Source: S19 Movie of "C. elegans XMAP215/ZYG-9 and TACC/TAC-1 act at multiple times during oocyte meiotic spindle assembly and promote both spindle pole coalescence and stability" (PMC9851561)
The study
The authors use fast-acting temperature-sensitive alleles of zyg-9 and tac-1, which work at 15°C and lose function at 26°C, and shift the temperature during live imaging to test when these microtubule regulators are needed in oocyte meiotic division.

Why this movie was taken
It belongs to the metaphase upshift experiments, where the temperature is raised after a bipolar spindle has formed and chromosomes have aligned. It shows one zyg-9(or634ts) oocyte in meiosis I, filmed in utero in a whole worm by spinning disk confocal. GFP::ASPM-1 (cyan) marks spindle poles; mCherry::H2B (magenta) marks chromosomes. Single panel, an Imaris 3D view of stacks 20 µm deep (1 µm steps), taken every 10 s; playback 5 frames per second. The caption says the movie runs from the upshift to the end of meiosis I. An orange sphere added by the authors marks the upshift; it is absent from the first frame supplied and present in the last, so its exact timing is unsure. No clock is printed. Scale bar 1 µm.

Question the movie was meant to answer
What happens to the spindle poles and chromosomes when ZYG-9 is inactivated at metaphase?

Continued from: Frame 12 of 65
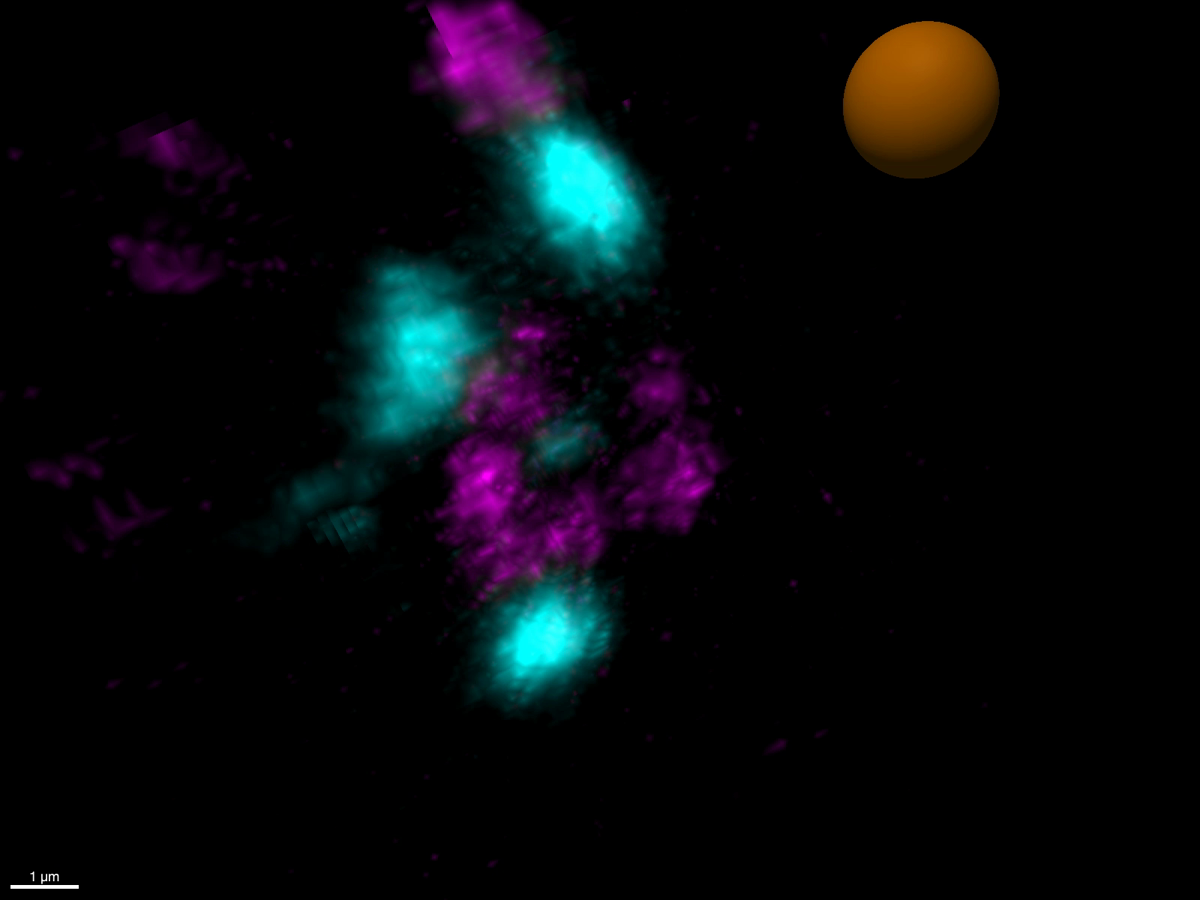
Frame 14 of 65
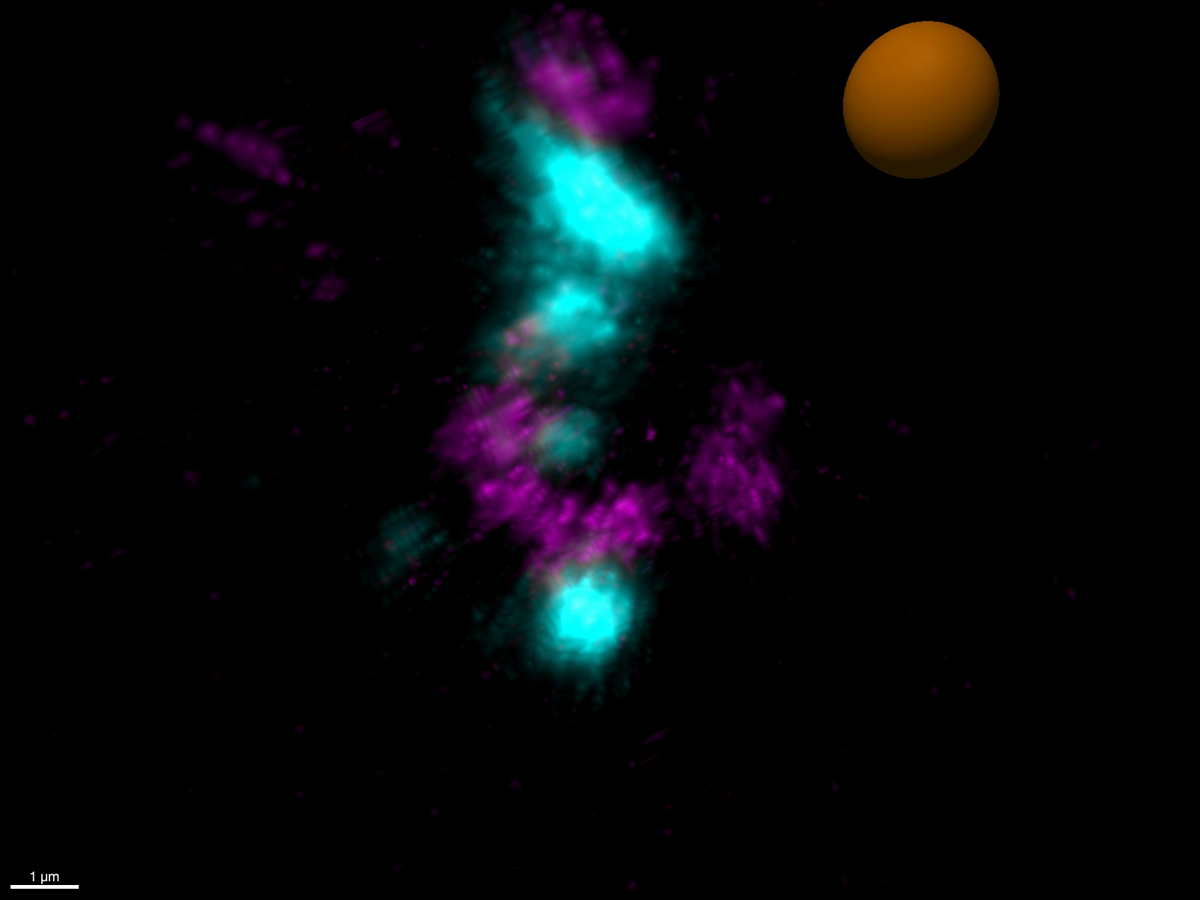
The third pole is now beside one main pole, their projected separation halving from about 3.4 to 1.7 µm in 20 s, with ASPM-1 filling the space between them. Minus-end motors could be drawing the two together, and coalescence of extra poles is common in acentrosomal spindles. However, the third pole mostly swings sideways onto the main axis while the opposite chromosome group and neighboring nuclei shift the same way, so a continuing roll probably accounts for much of it. Two cores remain, so they have not fused.

The third pole's core shrinks as the neighboring main pole broadens, but overlap prevents reading this as transfer. The main poles, about 6 µm apart, show no elongation.

The larger chromosome group forms an arc around the small internal ASPM-1 patch, now rounder and persistent enough to suggest a real minus-end cluster. The other group stands farther off, but this gap still runs pole to pole, so it is not anaphase.

The outer trail fades and its fragment does not follow the third pole, so my suggestion of a loose extension looks doubtful.

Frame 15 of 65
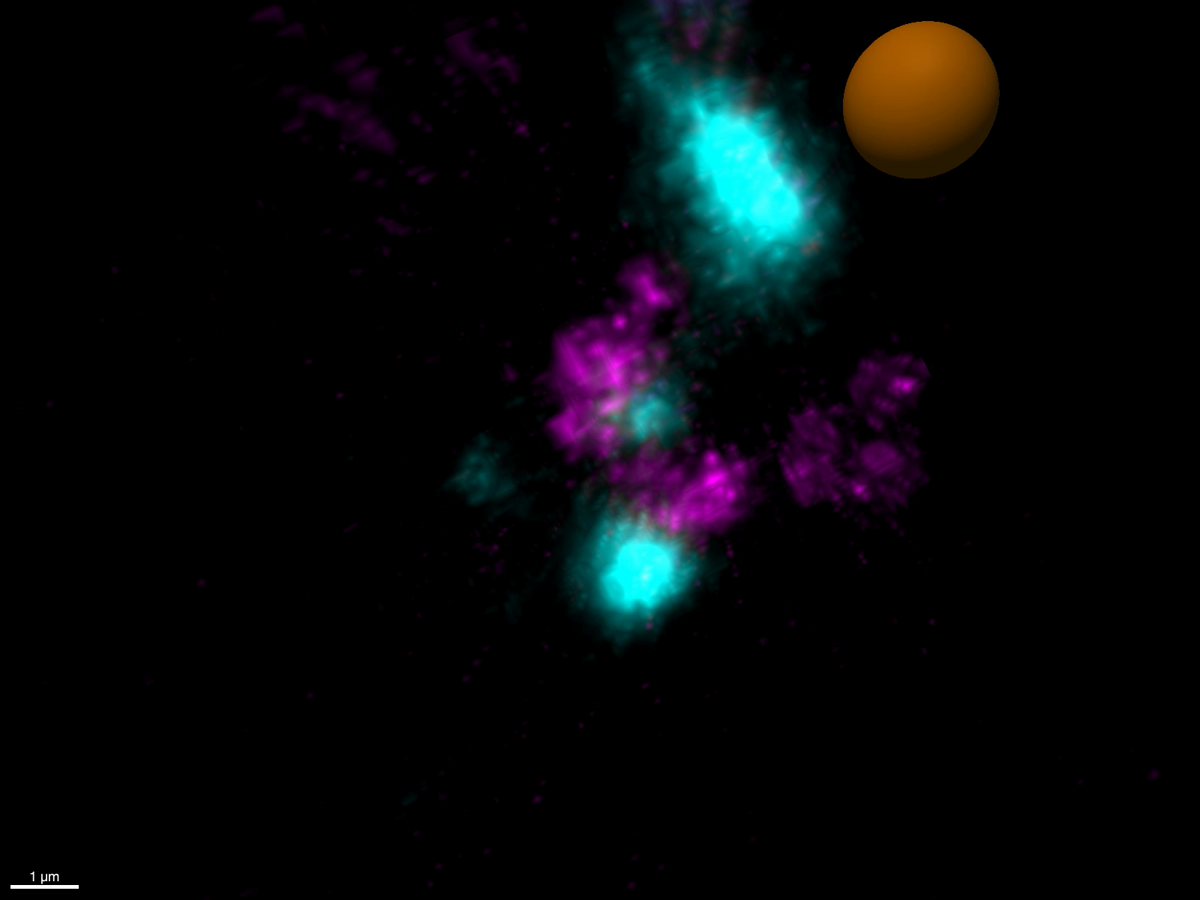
The oocyte now shows two large ASPM-1 poles again, because the third focus has joined or slipped behind the neighboring main pole within 10 s. Minus-end crosslinking and motors could have fused them: the third pole's core is gone from the gap, and the receiving pole has a fuller core and a broad halo toward the chromosomes. However, the preceding roll was already bringing the two into line, so one may simply hide the other. Staying together as the spindle turns would support fusion; reappearance of a second core would argue against it.

The main poles remain about 6 µm apart, so the spindle is not elongating. The whole field shifts again, consistent with worm movement.

The chromosome arc loosens into two masses flanking the internal ASPM-1 patch, and a small knob becomes distinct where the third pole had overlapped it. The group standing apart resolves into about three rounded lobes, perhaps individual bivalents. They remain off the main axis and have not collected into pole-directed sets, so congression is poor but anaphase is not evident.

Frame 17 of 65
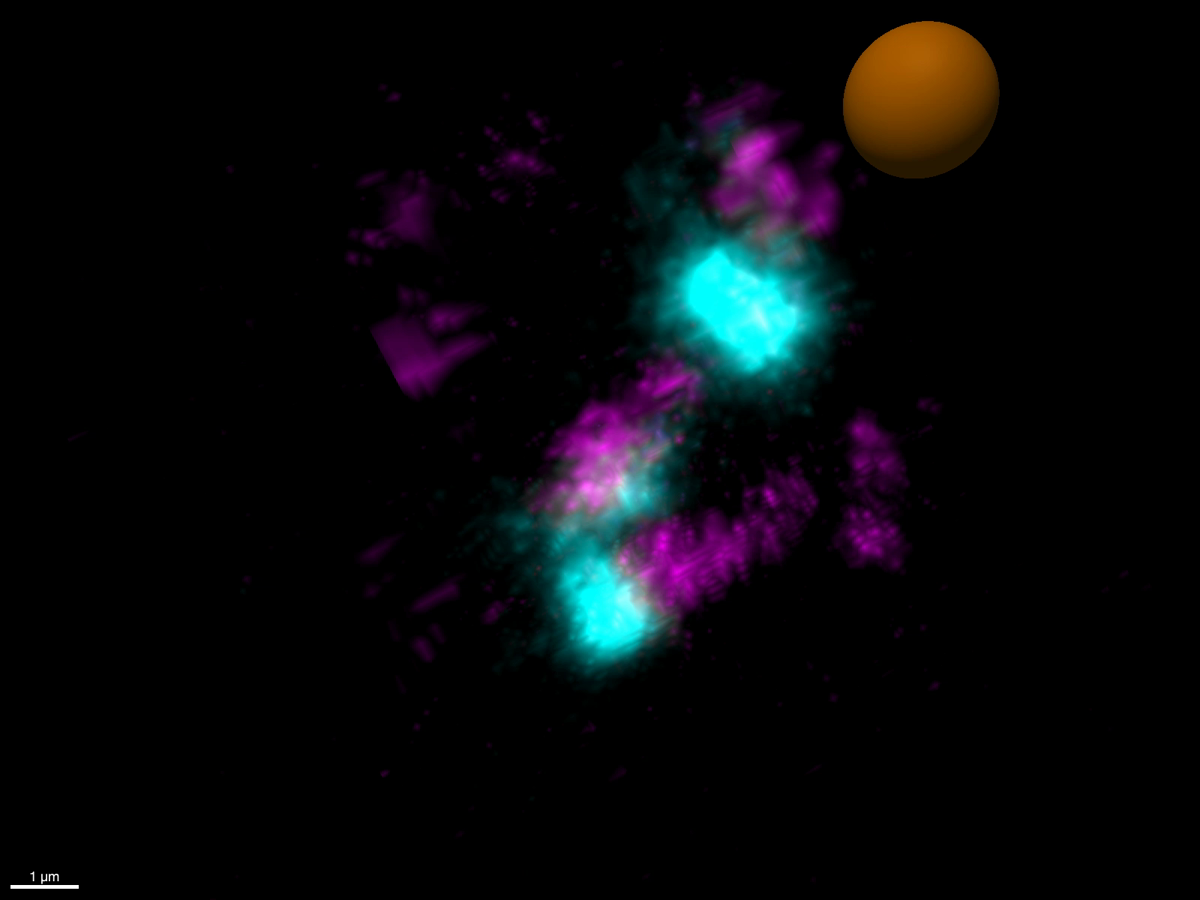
The third focus has not reappeared over 20 s, and the large pole that took it in keeps one core, now blockier and slightly shorter. That favors fusion modestly, since a hidden focus would have to stay lined up while the spindle moves.

The main poles draw closer in two steps, from about 6.0 to 4.9 µm. Metaphase spindles in other *C. elegans* oocytes shorten before anaphase, but neighboring nuclei on the large pole's side shift along with it, so tilt probably explains much of this.

Minus ends may also be gathering at the smaller pole. The faint outlying ASPM-1 patch closes from about 2.8 to 1.8 µm, and weak signal now joins it and the internal patch to that pole, although overlap in depth could link them.

The outlying chromosome group splits: one lobe joins the mass beside the smaller pole while about two stay outside. This suggests uneven attachment rather than anaphase, because no two pole-directed sets have formed.

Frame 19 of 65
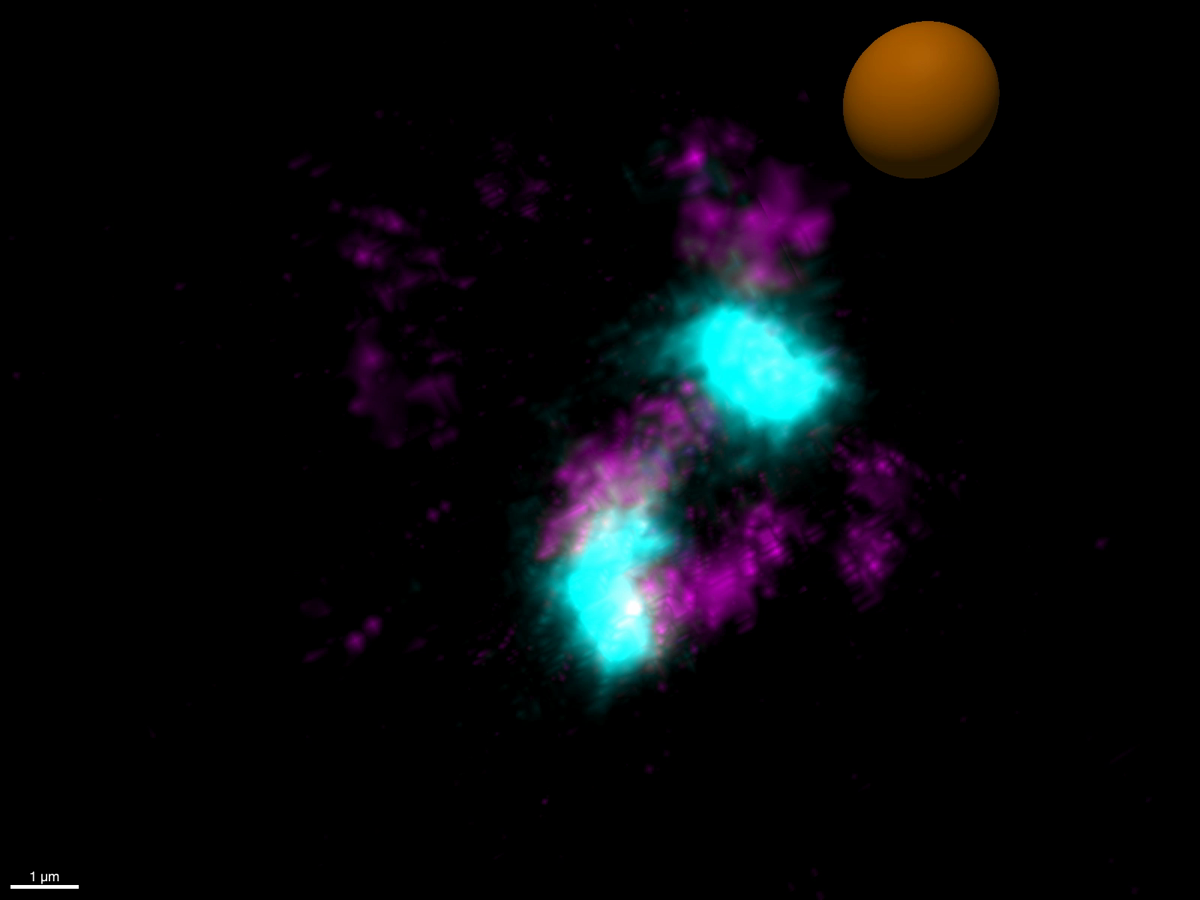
The smaller pole is now absorbing the ASPM-1 clusters beside it, much as the larger pole appeared to take in the third focus. The internal patch brightens and thickens its link to this pole within 10 s, and by 20 s the two form one elongated core about 2 µm long; the faint outlying patch has also disappeared into or behind it. Minus-end motors and crosslinkers are probably merging these microtubule clusters, so pole coalescence still works after upshift. Some overlap in depth is possible, but the added brightness suggests more ASPM-1 has collected here.

The larger pole keeps a single broad core, further favoring fusion over a hidden third focus.

Pole separation falls again, to roughly 3.7–3.9 µm between centers. Part of this comes from the smaller pole growing inward, and neighboring nuclei still shift along with the larger pole, so true spindle shortening remains uncertain.

The chromosomes remain in two lengthwise masses with two lobes outside. Both masses now overlap the enlarged smaller pole itself, because the absorbed patch lay among them, but no homologs visibly separate.

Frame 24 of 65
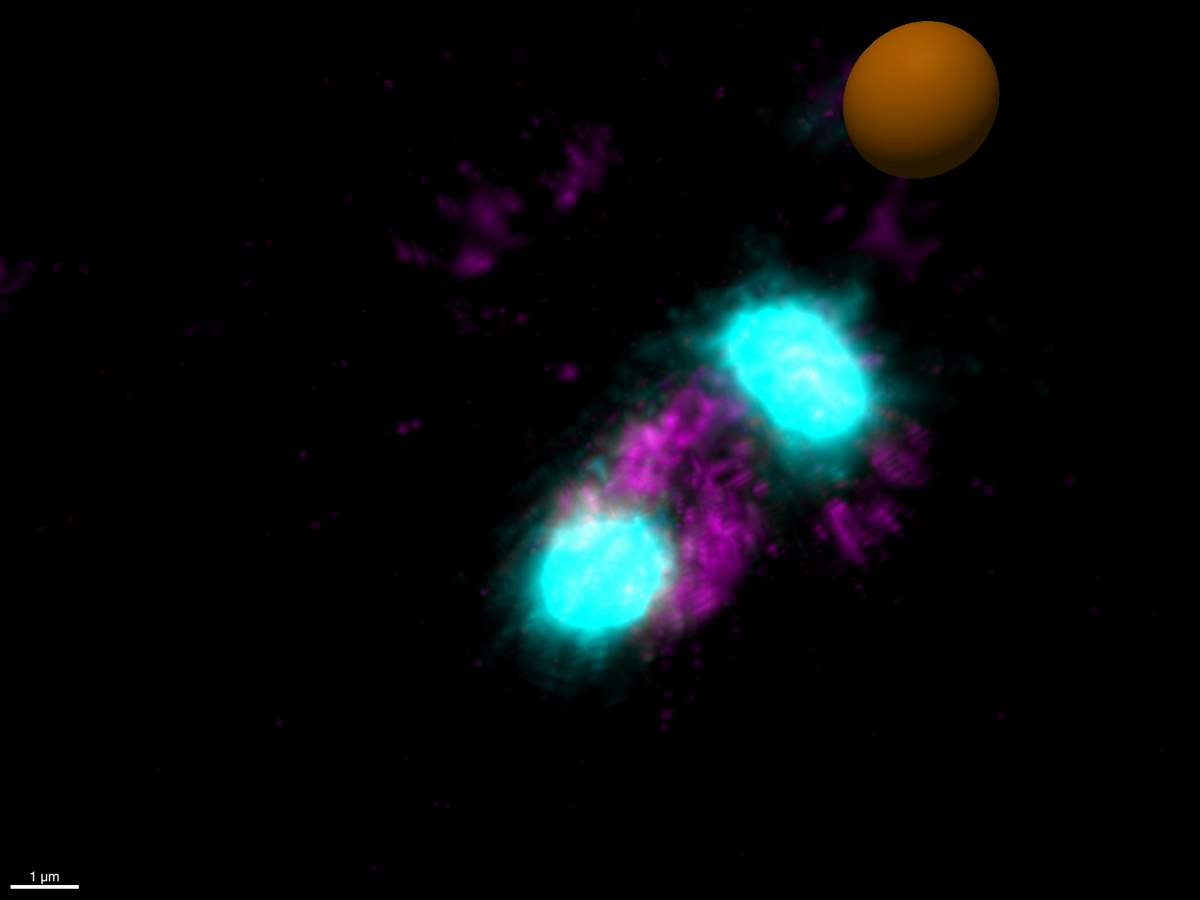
The smaller pole has finished merging its ASPM-1 clusters: the elongated, two-part core shortens and rounds up over about 30 s, then stays compact. This is what crosslinkers and minus-end motors would produce by pulling joined microtubule bundles into one focus. The larger pole also keeps a single core while the spindle shifts, so fusion of the third focus now looks likely. The extra foci have therefore been resolved into two poles nearly four minutes after upshift began, and the multipolar state was transient in this oocyte.

Pole separation dips to about 3.5 µm, then returns to about 4.1 µm in the last 10 s. That jump coincides with a field shift, so it is not yet anaphase elongation.

The two lengthwise chromosome masses close into a near-continuous block that reaches from the larger pole's inner edge over the smaller pole, although overlap in depth may contribute. Two lobes remain outside, beside the larger pole, so coalescing poles has not gathered every chromosome, and homologs have not visibly separated.

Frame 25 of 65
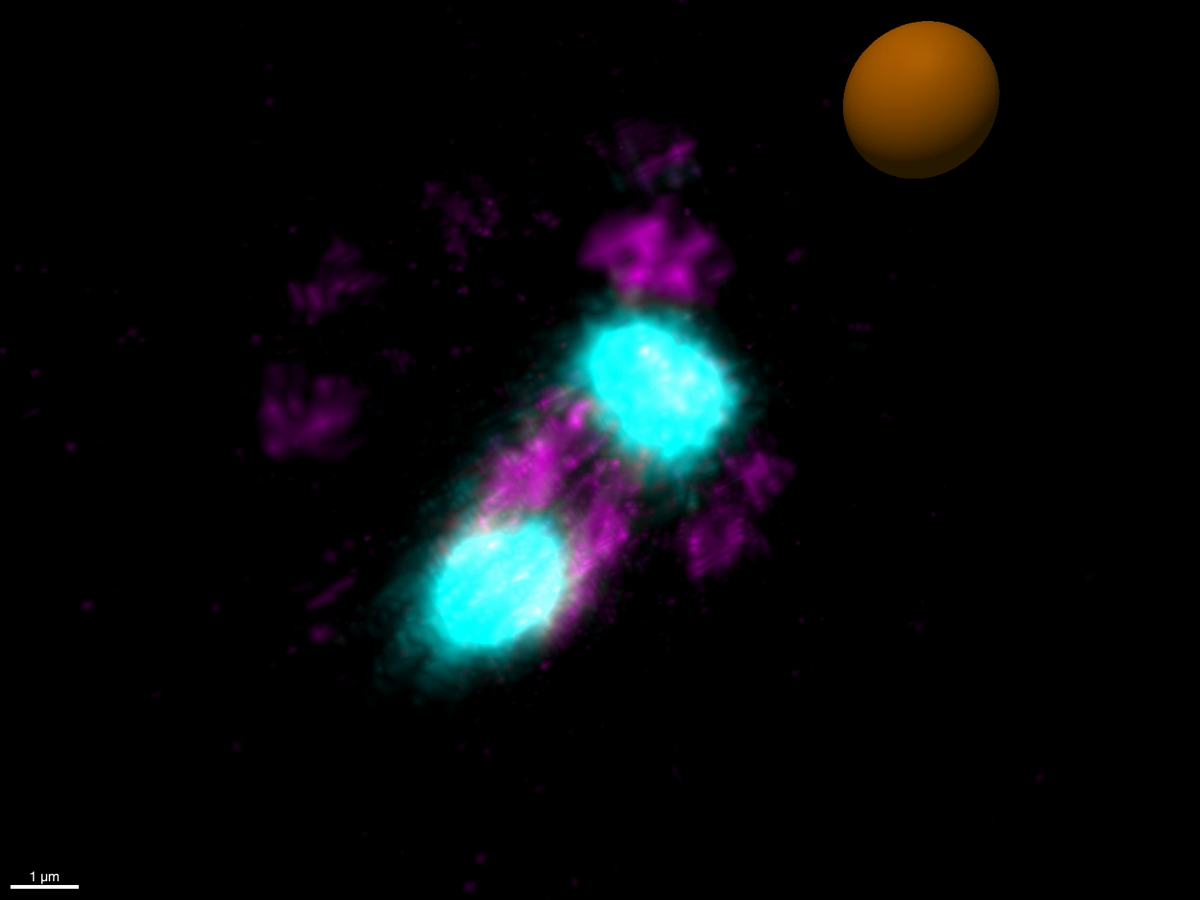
The oocyte keeps two compact ASPM-1 poles and no extra focus reappears, even as the spindle is carried about 1.5–2 µm by another whole-field shift, probably worm movement. The larger pole retains a single core, further supporting fusion with the third focus. Pole separation falls back to about 3.7 µm, so the rise to 4.1 µm was not the start of anaphase elongation. Because the larger pole moves farther than the smaller one, tilt probably accounts for some of this difference.

The chromosomes still span the short space between the poles as two lengthwise masses, with a dim gap again visible between them. The two outlying lobes move almost exactly with the larger pole. They may be attached to the spindle, or simply carried with the surrounding cytoplasm, but they have not been drawn back in.

H2B now bright just outside the larger pole did not visibly emerge from the spindle. It is probably a neighboring nucleus brought into view, not a homolog set leaving for a polar body.

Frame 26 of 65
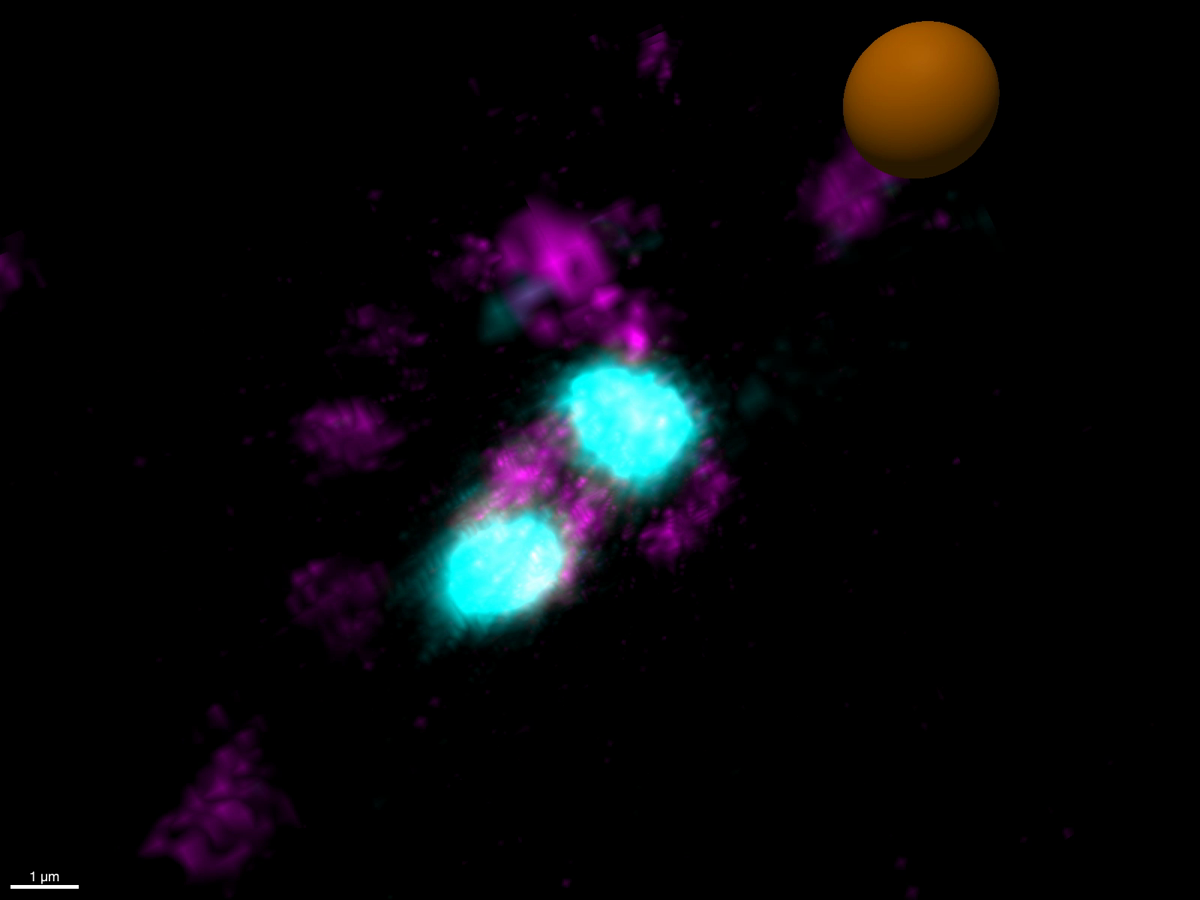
The oocyte keeps two compact ASPM-1 poles, now only about 2.8 µm apart, down from 3.7 µm 10 s earlier. Metaphase spindles in other *C. elegans* oocytes shorten before anaphase, so some real shortening is possible. However, the poles look smaller, neighboring nuclei on one side also crowd together, and new nuclei enter the view. The worm has probably moved in depth, and a tilting spindle could account for much of the rest.

The two lengthwise chromosome masses still bridge the narrowed space and also overlap the smaller pole strongly; weaker H2B signal lies over the larger one. Because H2B remains continuous from pole to pole, this looks like chromosomes and poles crowding together rather than homologs separating. The outlying lobes lie nearer the larger pole, but roughly in proportion to the overall contraction, so they have not clearly been recaptured.

A cluster of H2B lobes, one very bright, now touches the outer side of the larger pole. It most likely includes the neighboring nucleus already seen there, though a chromosome hidden beside the pole cannot be ruled out. The faint ASPM-1-channel patches nearby appear abruptly and are not convincing new foci.

